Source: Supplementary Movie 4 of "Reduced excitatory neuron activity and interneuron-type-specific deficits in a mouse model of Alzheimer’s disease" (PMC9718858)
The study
The authors use in vivo two-photon calcium imaging through a cranial window to compare the spontaneous activity of excitatory neurons and two types of inhibitory interneuron in layer 2/3 of the somatosensory cortex, in APP/PS1 mice (an amyloid model of Alzheimer's disease) and non-transgenic controls. Mice were 8-11 months old.

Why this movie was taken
It is an example recording of excitatory (pyramidal) neurons in an APP/PS1 mouse under 1% isoflurane, with no stimulus given. Grey is GCaMP6s, a calcium sensor driven by the CaMKIIα promoter; it brightens when calcium rises and serves as a proxy for action potential firing. Magenta is an amyloid plaque, labelled in this study with LCO-HS-169. Single panel, 500 frames. The printed clock runs from 0 to 598 s, about 1.2 s per frame; the methods give 5 Hz acquisition, so how the clock relates to the acquisition rate is unclear. Scale bar 60 µm.

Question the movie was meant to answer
What spontaneous calcium activity do excitatory neurons show in a field containing a plaque, and does it relate to their distance from the plaque?

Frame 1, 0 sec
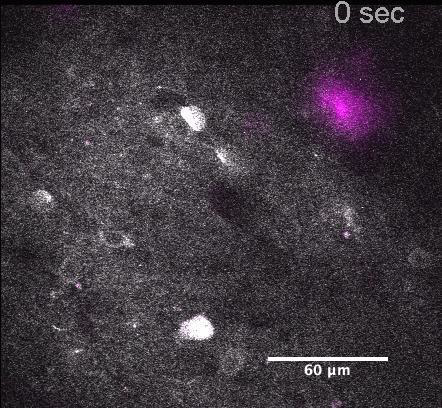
This is layer 2/3 of the somatosensory cortex in a living, lightly anaesthetised APP/PS1 mouse, where pyramidal neurons excite one another and local interneurons hold them in check. When a pyramidal cell fires, voltage-gated channels admit calcium, which binds GCaMP6s and brightens it; pumps and exchangers then clear the calcium, and the sensor fades over a second or more. Isoflurane dampens firing, and no stimulus is given, so any transients will be spontaneous. Amyloid may upset the excitation-inhibition balance, and the recording asks whether activity varies with distance from the plaque.

Most of the network looks quiet at this instant: several pyramidal somata are only faint rings, their cytoplasm holding dim sensor around a darker nucleus, amid hazy neuropil. Two somata, roughly 75 and 130 µm from the plaque core, are far brighter and filled throughout. They may be firing, but chronically raised calcium or sensor that has entered the nucleus would look the same; only their change over time can tell. The LCO-HS-169-labelled plaque has a dense core and diffuse halo, with no bright soma beside it. The dark elongated gap near the centre is probably a blood vessel, which excludes the sensor.

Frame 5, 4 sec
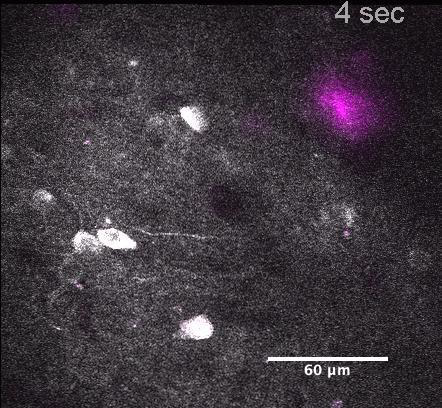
A pyramidal neuron about 130 µm from the plaque core fires, and a neighbour joins it. The first was a dim ring at the start. Within about a second its cytoplasm brightens sharply around a still-dark nucleus, as expected when spikes open voltage-gated calcium channels. A thin process, probably its dendrite, lights up with it. That process fades by 2 s while the soma dims only partly, probably because a thin process has more membrane per volume and clears calcium faster.

At 4 s soma and process brighten again, so this is a second burst on top of residual calcium. The adjacent soma, faint at 2-3 s, now brightens strongly too, which suggests shared input or a brief network up-state, though two cells cannot decide this. A soma about 65 µm from the plaque fades between 1 and 2 s, probably the tail of an earlier transient.

The two filled somata stay bright, which favours sustained calcium or nuclear sensor over one brief burst. No soma beside the plaque has lit up.

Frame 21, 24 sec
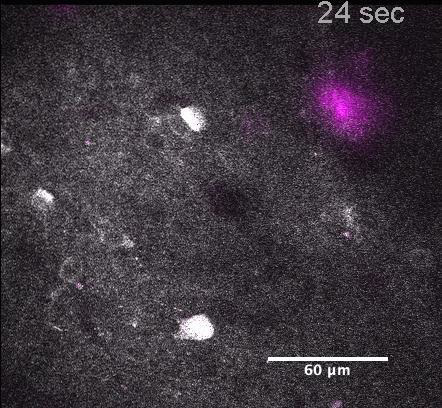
The pyramidal neuron about 130 µm from the plaque fires in repeated bursts and then falls nearly silent. Calcium has drained to about half its peak level by 8-10 s, leaving a cytoplasmic ring around a dark nucleus. The ring rebrightens at 14 s, with its process faintly visible, so renewed spiking has added calcium. It is still clear at 20 s but almost gone by 24 s, mostly through calcium clearance.

Its neighbour recovers at 10 s and again at 13 s, just before the first cell's 14 s peak, and is dim when that peak arrives. The two cells are therefore active within about a second of each other without matching burst for burst, which fits loosely shared input better than tight coupling. Activity appears elsewhere too: a cell about 170 µm from the plaque lights up by 18 s and then fades, and another about 155 µm away brightens from 21 s and holds to 24 s.

The two filled somata still do not decay, supporting chronically high calcium or nuclear sensor, although their brightest parts saturate the display and small changes could be hidden. No clear transient appears beside the plaque, but few cells are visible there.

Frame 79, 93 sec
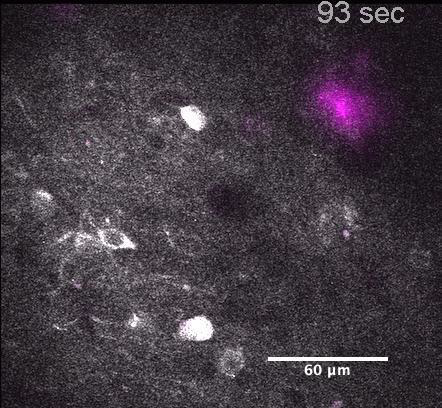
Several pyramidal neurons fire in separate bouts, and the strongest belongs to a cell the first neuron does not accompany. The neuron about 130 µm from the plaque bursts at 26-33 s, then more weakly near 41, 58, 69 and 73 s, and is silent through 80-88 s before firing again at 91-93 s. Calcium fills its cytoplasm and tapered end while the nucleus stays dark.

Its neighbour brightens at 37 s, then fires hardest at 84-88 s: at 86 s its soma is filled and a dendrite rises from it, while the first cell is at its dimmest. A soma about 155 µm from the plaque fills with calcium around 50 s, with a fine process beside it. The cell beside the lower filled soma brightens at 55 and 69-73 s together with a long thin process that probably is its dendrite. A soma about 165 µm away flashes at 90 s. Such staggered firing argues for cell-specific drive, with only loose grouping at 93 s, when the first two cells and several fine processes are lit together.

Closer to amyloid, a ring-shaped soma about 60 µm from the plaque core brightens briefly at 43 and 91 s, so cells there also fire. The two filled somata never decay, making ordinary transients still less likely.

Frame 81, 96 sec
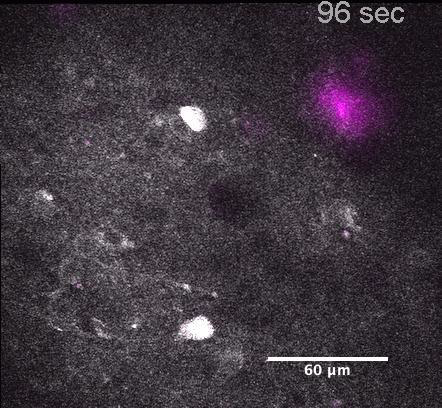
The loosely grouped bout is ending: with little new spiking, pumps and exchangers probably clear calcium faster than it enters. In the neuron about 130 µm from the plaque, the cytoplasmic ring dims by 94 s and is only a faint remnant at 96 s. Its neighbour stays visible at 94 s and then almost disappears, while the fine process beside it is already lost by 94 s. That order again fits faster clearance in thin processes. The soma beside the lower filled cell, about 150 µm from the plaque, fades too, so the shared decline is compatible with a brief network up-state ending.

The decline is not uniform. A beaded process near the lower filled soma becomes clearer at 96 s as others vanish, probably because a different dendrite is now active, since the surrounding neuropil pattern holds steady. The ring about 60 µm from the plaque stays faintly visible without a new transient. Both filled somata persist, and no transient appears beside the plaque.

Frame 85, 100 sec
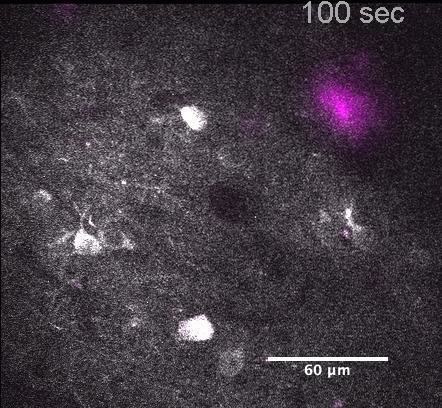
The bout that seemed to be ending at 96 s had only paused, and two adjacent pyramidal neurons now fire in turn. Fine processes around them light up at 97 s and are mostly gone by 98 s. At 99 s calcium brightens the cytoplasm of the neuron about 130 µm from the plaque around its dark nucleus, while the adjoining soma, about 140 µm away, is only modestly bright. By 100 s the first has faded to a remnant and the second is bright, with dendrite-like processes. Staggered recruitment by loosely shared input, or by local excitation, could explain this order.

The neuropil pattern around the cells barely changes, so the exchange is mostly calcium rather than focus. Across this movie a soma's signal commonly halves between one frame and the next, so a fade within about a second is ordinary clearance here.

About 55 µm from the plaque, a branched structure brightens sharply at 100 s, probably a transient in the soma and proximal dendrites of a neuron near the amyloid. Both filled somata persist.

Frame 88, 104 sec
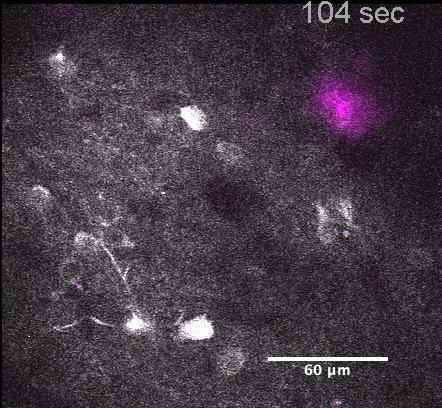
Activity spreads through several pyramidal neurons at once, on both sides of the field. The neuron about 140 µm from the plaque fires hardest at 102 s, filled with calcium and with one dendrite showing, and is fading by 104 s. As it fades, the soma beside the lower filled cell brightens by 103 s and peaks at 104 s. A branched process running up from it and fine processes beside it light with it. The same oblique process appeared with this soma at 72 s, so it is probably this cell's dendrite carrying calcium from back-propagating spikes, not a link to the 140 µm neuron whose soma it passes. Another soma, also about 140 µm from the plaque, lights up at 104 s.

Near the amyloid, the ring-shaped soma about 60 µm from the plaque core brightens over the same seconds and peaks at 103 s, with the branched neighbour at 55 µm also visible. Its signal then halves. This is the clearest plaque-near transient so far, and its timing fits a brief network up-state reaching cells at very different distances.

The neuropil pattern is unchanged at 102 and 103 s and slips for the single image at 104 s, so only details new at 104 s may reflect movement. The filled somata persist.

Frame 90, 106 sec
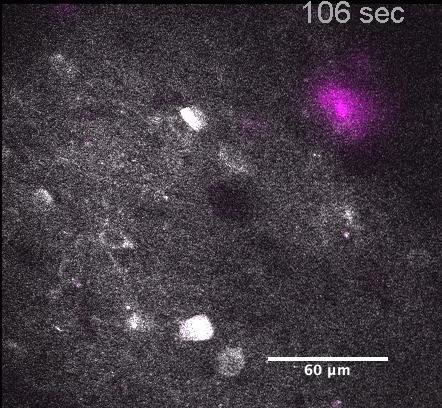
The spreading bout subsides as calcium is cleared, cell by cell. The soma beside the lower filled cell drops to about two-thirds of its peak by 105-106 s and its thin processes largely vanish, leaving a bright spot beside it, perhaps a dendrite in cross-section. Processes fading before the soma fits their larger membrane for their volume. The image slipped for one frame at 104 s and has returned by 105 s, so a little of this drop may be movement, but the soma's steady fade supports the reading that it fired.

The neuron about 130 µm from the plaque reappears at 105 s as a cytoplasmic ring around a dark nucleus, then dims modestly by 106 s, probably a brief burst, while its neighbour's cap continues to fade. Their order is again one after the other.

The ring-shaped soma about 60 µm from the plaque has lost nearly all its 103 s signal by 105 s. A soma on the near side of the vessel, also about 60 µm from the core, stays modestly raised. Both filled somata persist, still favouring chronic calcium elevation or nuclear sensor.

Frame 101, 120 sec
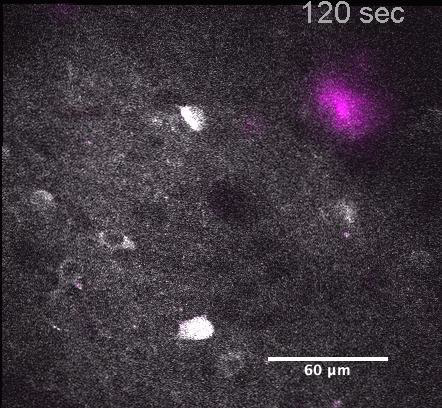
The neuron about 130 µm from the plaque fires two more bouts. Its cytoplasmic ring is bright at 109 s, weak at 111-114 s, bright again at 115-118 s and dim by 120 s. A separate soma about 140 µm from the plaque brightens at 111-112 s, when the first is weak, which argues against tightly shared drive.

Dendrites close to amyloid now light up. At 114-115 s two thin processes run from the cells about 55 µm from the plaque to within roughly 20 µm of its core, and a third shows on the far side of those cells. All are faint by 117 s. They brighten together with their parent patch, so a dendritic calcium transient is the likely cause, and it shows that neurites beside the plaque can still carry calcium signals.

A slow change of plane complicates the edges of this interval. The upper filled soma dims by about a quarter between 104 and 117 s while the plaque brightens slightly. It then recovers at 119-121 s, just as the first neuron and the ring below the lower filled cell fade. Part of those last declines is therefore probably movement. Both filled somata persist.

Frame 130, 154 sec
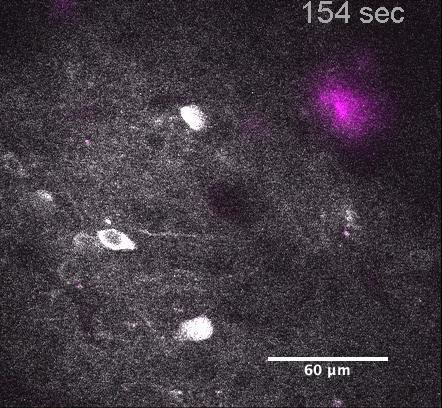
The neuron about 130 µm from the plaque rests for roughly half a minute, then fires its strongest burst since 120 s. Its ring is faint at 126-136 s, rises slightly at 142 s and sinks by 148 s. By 154 s calcium fills the cytoplasm and tapered end around a darker nucleus. Because the soma's outline was already visible beforehand, spike-driven calcium entry explains this better than focus alone.

The adjoining soma, about 145 µm from the plaque, brightens weakly at 142 and 154 s and is fainter between. This pairing again fits partly shared input, though out-of-focus light may contribute. At 154 s a thin process some 35 µm long lights with the firing cell. The same process appeared with that cell's bursts at 1 and 4 s, so it is probably its dendrite, invaded by back-propagating spikes, although the stretch joining it to the soma lies out of the plane. Fine neurites near the lower filled soma also show.

Cells about 55 µm from the plaque show no comparable burst, and both filled somata persist.

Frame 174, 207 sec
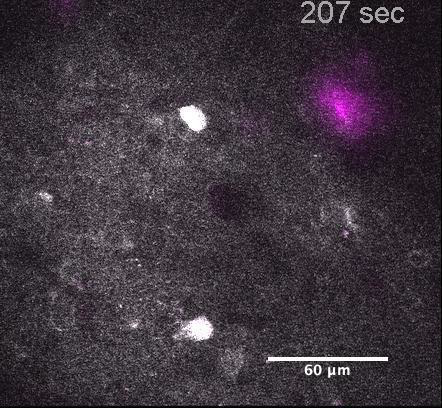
The neuron about 130 µm from the plaque enters its busiest spell, with a dozen or so closely spaced calcium peaks from 154 to 198 s. The highest come at 174-176, 182, 189 and 198 s, with dips between, so it fires in repeated bursts rather than one long plateau.

Its neighbour joins some of them. At 176, 192 and 195 s the adjoining cell brightens as a clear ring around its nucleus for about one image while the first is already active, then fades. Most of the first cell's bursts pass without it. Loosely shared drive, in which only the stronger inputs bring the second cell to threshold, would explain this.

A ring-shaped soma about 50 µm from the plaque core fires over the same period. It appears near 170 s, peaks at 176 s in the same image as both distant neurons, flickers to 182 s and is gone by about 185 s. A brief up-state could recruit cells near and far together. Elsewhere a soma about 155 µm away and one beside the upper filled cell brighten at 160 s.

By 199-207 s the busiest neuron quiets. At 207 s even its resting outline is hard to see, which small movement may explain. Both filled somata persist.

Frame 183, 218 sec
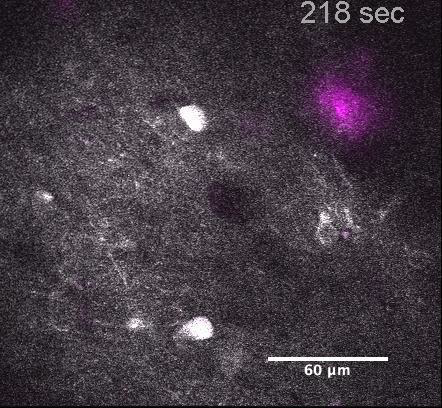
Pyramidal cells closer to the plaque fire again. The neighbouring somata about 55-60 µm from the core are faint through 214 s, grow clearer at 216 s and by 218 s have bright cytoplasmic rims. The thin processes seen at 114 s, running toward the plaque to within about 20-25 µm of its core, light up with them. Spike-driven calcium entry explains somata and dendrites brightening together, and the return of the same processes makes it likely that they belong to these cells.

The soma beside the lower filled cell, about 150 µm from the plaque, brightens at 218 s with the oblique dendrite that accompanied it at 104 s. Activity in near and far cells within the same second fits a brief network up-state. The vessel's shadow changes a little, but the neuropil pattern is close to that of neighbouring seconds, so a focal shift does not readily explain the whole group.

The neuron about 130 µm away reappears weakly at 208-210 s and then sinks to baseline. It does not clearly join at 218 s, so recruitment is selective. Both filled somata persist.

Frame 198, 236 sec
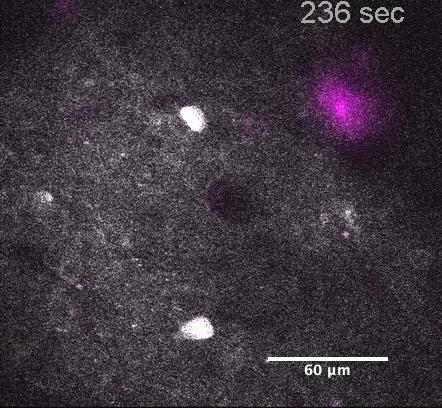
The cells and dendrites beside the plaque keep firing, and distant neurons fire between their bursts. The somata 55-60 µm from the core dim by 220 s, then the ring-shaped one brightens at 223 s at least as strongly as at 218 s, and again more weakly at 235 s. Between these, at 226 and especially 229 s, the paired processes running toward the plaque shine from about 45 to 20 µm from its core, with a third process on the far side. The ring soma is dim in those images, so the dendrites probably belong to its neighbour at 55 µm or to a cell just out of plane. Repeated transients in neurites this close show that amyloid has not silenced them. The neuropil pattern changes only slightly at 229 s, so movement may sharpen these dendrites but does not explain the recurrence.

A soma about 160 µm from the core has a bright cytoplasmic ring at 230 s and dims by 232 s, as the neuron about 130 µm away peaks after a weaker bout at 225-226 s. Their stagger fits loosely shared or local excitation. The 130 µm ring is nearly gone by 236 s. Activity in this stretch is thus at least as evident near the plaque as far from it. Both filled somata persist.

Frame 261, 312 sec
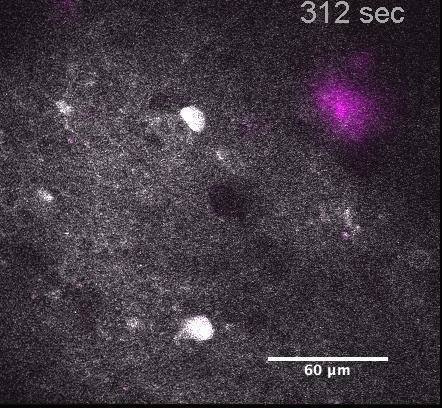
The pyramidal population is mostly quiet here, with brief, scattered events in different cells. The paired dendrites running toward the plaque flash once more at 237 s and are faint a second later. The neuron about 130 µm from the plaque stays at baseline throughout, so its bursting has stopped or it has slipped partly out of plane.

At 272-273 s a soma with a process brightens about 125 µm from the plaque, and is gone a second or two later. A few neurites light at 290 s. At 304 s a soma beside the vessel, about 60 µm from the core, and a ring-shaped soma about 85 µm away brighten in the same image. At 309 s the soma beside the lower filled cell, about 150 µm away, fires with its oblique dendrite. A soma about 140 µm away brightens in steps from 307 s, and is brightest at 312 s with a thin process. The neuropil pattern stays steady, so calcium transients explain these better than movement.

The soma about 155 µm from the plaque holds a low, steady signal, well below its earlier bursts. The cells 55-60 µm away vary only weakly after 237 s, and both filled somata persist. Sparse events fall at both near and far distances, without clustering around amyloid.

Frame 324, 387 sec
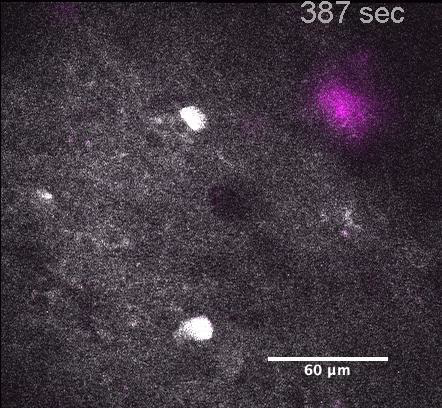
Strong firing returns across the field. The neuron about 130 µm from the plaque bursts at 318-320 s, reaches its highest signal of the recording so far at 327 s with its long thin dendrite, and fires again near 334 and 340 s. The soma beside the lower filled cell brightens weakly with it at 320 and 334 s.

At 336-338 s a neuron about 140 µm from the plaque raises calcium through much of its arbor: the soma and several radiating dendrites shine, one running about 50 µm toward the 130 µm neuron. Spikes spreading into the dendrites, probably with synaptic input, would explain this. The small body at 312 s was this cell's weaker transient. The 130 µm neuron is between its own peaks at 337 s, so the two fire seconds apart rather than together. Part of the long dendrite is already lit at 334 s, before the soma, perhaps from local synaptic input.

Cells near amyloid follow. The ring-shaped soma about 60 µm from the core brightens at 340 s and, more weakly, at 351 s, and the dendrites running toward the plaque light at 357-360 s. The lower cell then gives a strong burst at 360 s with three dendrites, and the soma about 155 µm away one at 343 s. By 366-387 s the network is nearly quiet. The filled somata persist.

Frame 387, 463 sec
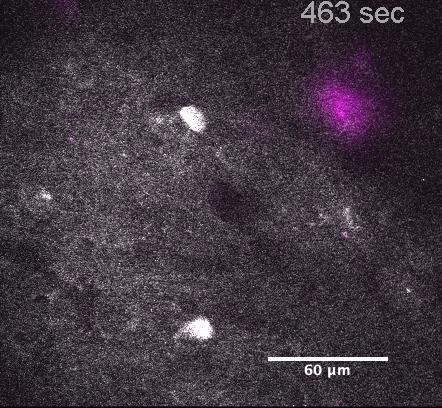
The pyramidal network stays mostly silent for over a minute, probably because isoflurane keeps most cells below spike threshold. Only brief, single-cell events interrupt it. With little spiking, GCaMP6s stays near its resting level, leaving mainly diffuse neuropil signal. The cell that filled its dendrites at 337 s shows no comparable burst.

The soma beside the lower filled cell, about 150 µm from the plaque, brightens at 412 s and is back near baseline within a few seconds. The neuron 130 µm from the plaque shows its ring for about one image at 441 s, so it is still excitable and still near the plane. A soma about 140 µm away brightens at 459 s, with a long thin process visible a second later. These fit isolated, weak spiking rather than a shared up-state.

The soma about 155 µm away now shows only a small bright tip, with modest rises near 435 and 447 s. The patch 55-60 µm from the plaque barely changes, so near and far cells are quiet alike. After about 440 s the lower filled soma and the plaque begin to dim together, which points to slow drift of the plane rather than falling calcium. Both filled somata persist.

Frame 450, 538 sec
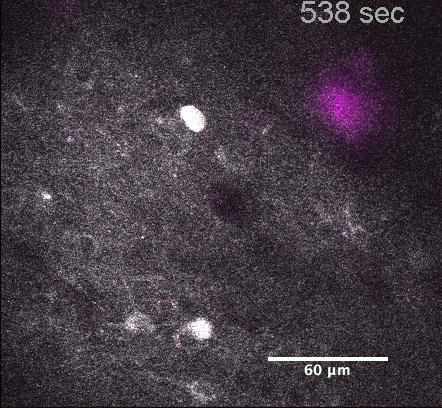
Sparse bursts return, first far from amyloid and then near it. The soma about 150 µm from the plaque, beside the lower filled cell, fires strongly at 470-474 s: at 472 s its cytoplasm is bright and the oblique dendrite rising from it is lit, the same one seen at 104, 309 and 360 s. It has faded by 476 s, flickers weakly near 489 s and brightens again, less strongly, at 538 s. Spikes carrying calcium from soma into dendrites explain this repeated pattern. A second soma-like structure with a process, about 155 µm from the plaque, is lit at 537-538 s, fitting loosely shared input.

At 507 s the ring-shaped soma about 60 µm from the plaque core brightens sharply for about one image. The soma about 140 µm away that filled its dendrites at 337 s brightens in the same seconds. Near and distant cells can therefore still be active together.

The lower filled soma has lost roughly a quarter of its signal since 420 s, with a dark notch opening beside it, while the plaque has dimmed too. Slow drift of the plane explains both, and it also means that resting outlines of other cells may be lost. The spot about 155 µm away is probably the tip of the soma that filled at 50 and 343 s. Both filled somata persist.

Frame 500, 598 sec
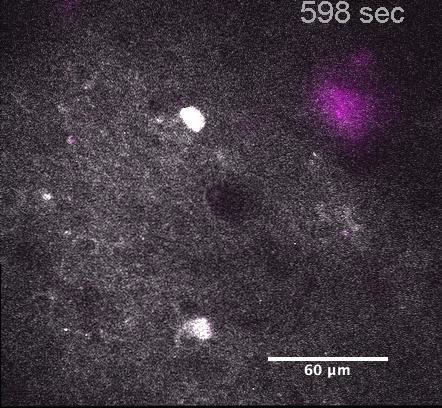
The pyramidal network returns to low activity, with small events scattered through several cells. The soma beside the lower filled cell falls to a dim ring within a second or two of 538 s and the second soma, about 155 µm from the plaque, fades, consistent with calcium clearance after a brief bout.

A ring beside the upper filled soma, about 80 µm from the plaque, shows at 550 s. The soma about 140 µm away brightens weakly at 567 s. The tip of the soma about 155 µm away is raised at 553 s and through about 578-590 s. At 589 s curved processes show beside the cells 55-60 µm from the plaque, including the one on their far side that lit at 229 s, and are gone by 598 s. Their return in the same place favours a weak dendritic transient, though movement may help.

Both filled somata outlast the recording, favouring chronic calcium elevation or nuclear sensor. The lower one ends about a third dimmer than it began and the plaque about a quarter dimmer, while the upper one is slightly brighter, so slow drift of the plane fits better than a calcium fall or uniform bleaching. Over the movie, clear transients arose 130-160 µm from amyloid and also 50-60 µm from it, but few cells lie close, so this field cannot establish a distance effect.

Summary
Pyramidal neurons in this lightly anaesthetised cortex probably stay mostly below spike threshold, held down by isoflurane and local inhibition, and fire in sparse bouts. Spikes admit calcium, which brightens GCaMP6s in the cytoplasm around a darker nucleus; the signal commonly halves within about a second as pumps and exchangers clear it. The most active neuron, about 130 µm from the plaque, fired some twenty bouts, densest at 0-33 and 154-198 s and highest at 327 s. Its neighbour burst hardest at 86 and 102 s, when the first was nearly silent, and joined it at 4, 176, 192 and 195 s, so their drive is shared only loosely. Another cell about 150 µm away fired with its dendrites at 104, 360 and 472 s, and one about 140 µm away lit its whole visible arbor at 336-338 s.

Cells near the plaque fired too. A ring-shaped soma about 60 µm from the core gave at least nine brief transients (strongest at 103, 218, 223, 340 and 507 s), one about 50 µm away fired at 170-182 s, and dendrites reaching within about 20 µm of the core lit at 114, 226, 229, 237 and 358 s. Activity thinned after about 366 s. The plane slipped for one image at 104 s and drifted slowly, most clearly after 440 s, so part of the late quiet may be lost focus. Two filled somata stayed bright throughout.

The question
The movie answers the first part: excitatory neurons show sparse, spontaneous, mostly cell-specific calcium bouts that often invade their dendrites, with occasional moments when near and far cells are lit together (103-104, 176, 218, 507 s). It does not settle the relation to distance. The single busiest cell lay 130 µm away, but cells at 50-60 µm and dendrites beside the plaque were repeatedly active, so this field shows neither silence nor obvious excess around amyloid. Few somata were visible near the plaque, transients there were smaller and shorter, and plaques outside the plane could matter. One field cannot show whether amyloid changes activity. Other work is divided on whether highly active cells gather at plaques (PMC8651654).

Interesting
Two somata, about 75 and 130 µm from the plaque, stay filled with signal throughout. They may have chronically raised calcium or GCaMP6s in the nucleus; nuclear-filled GCaMP6 cells are known to respond weakly and decay slowly (PMC4846379), and nuclear accumulation accompanies cell damage (PMC5904127). The lower cell's late dimming tracks the plaque's and is probably drift. Their display is saturated, so small transients could be hidden. In the paper's non-transgenic example, the brightest somata return to dim rings between bouts, but that field is small. Lifetime imaging of a calcium sensor, repeat imaging over days and histology for nuclear GCaMP would separate the causes.

Dendrites that run up to the plaque light repeatedly at 226-237 s while the nearest ring soma is dim, so they may belong to another cell or carry local events. My confidence is moderate that these are true transients and low about their owner. Volumetric imaging of single labelled neurons would test it.

Small puncta carry signal in the LCO-HS-169 channel well away from the plaque, including one beside the cells 55-60 µm from it. They could be tiny amyloid deposits or lipofuscin in ageing cells, so distance to the large plaque may misstate amyloid exposure. My confidence is low. Undyed control mice, spectral imaging and amyloid antibody staining would test this.

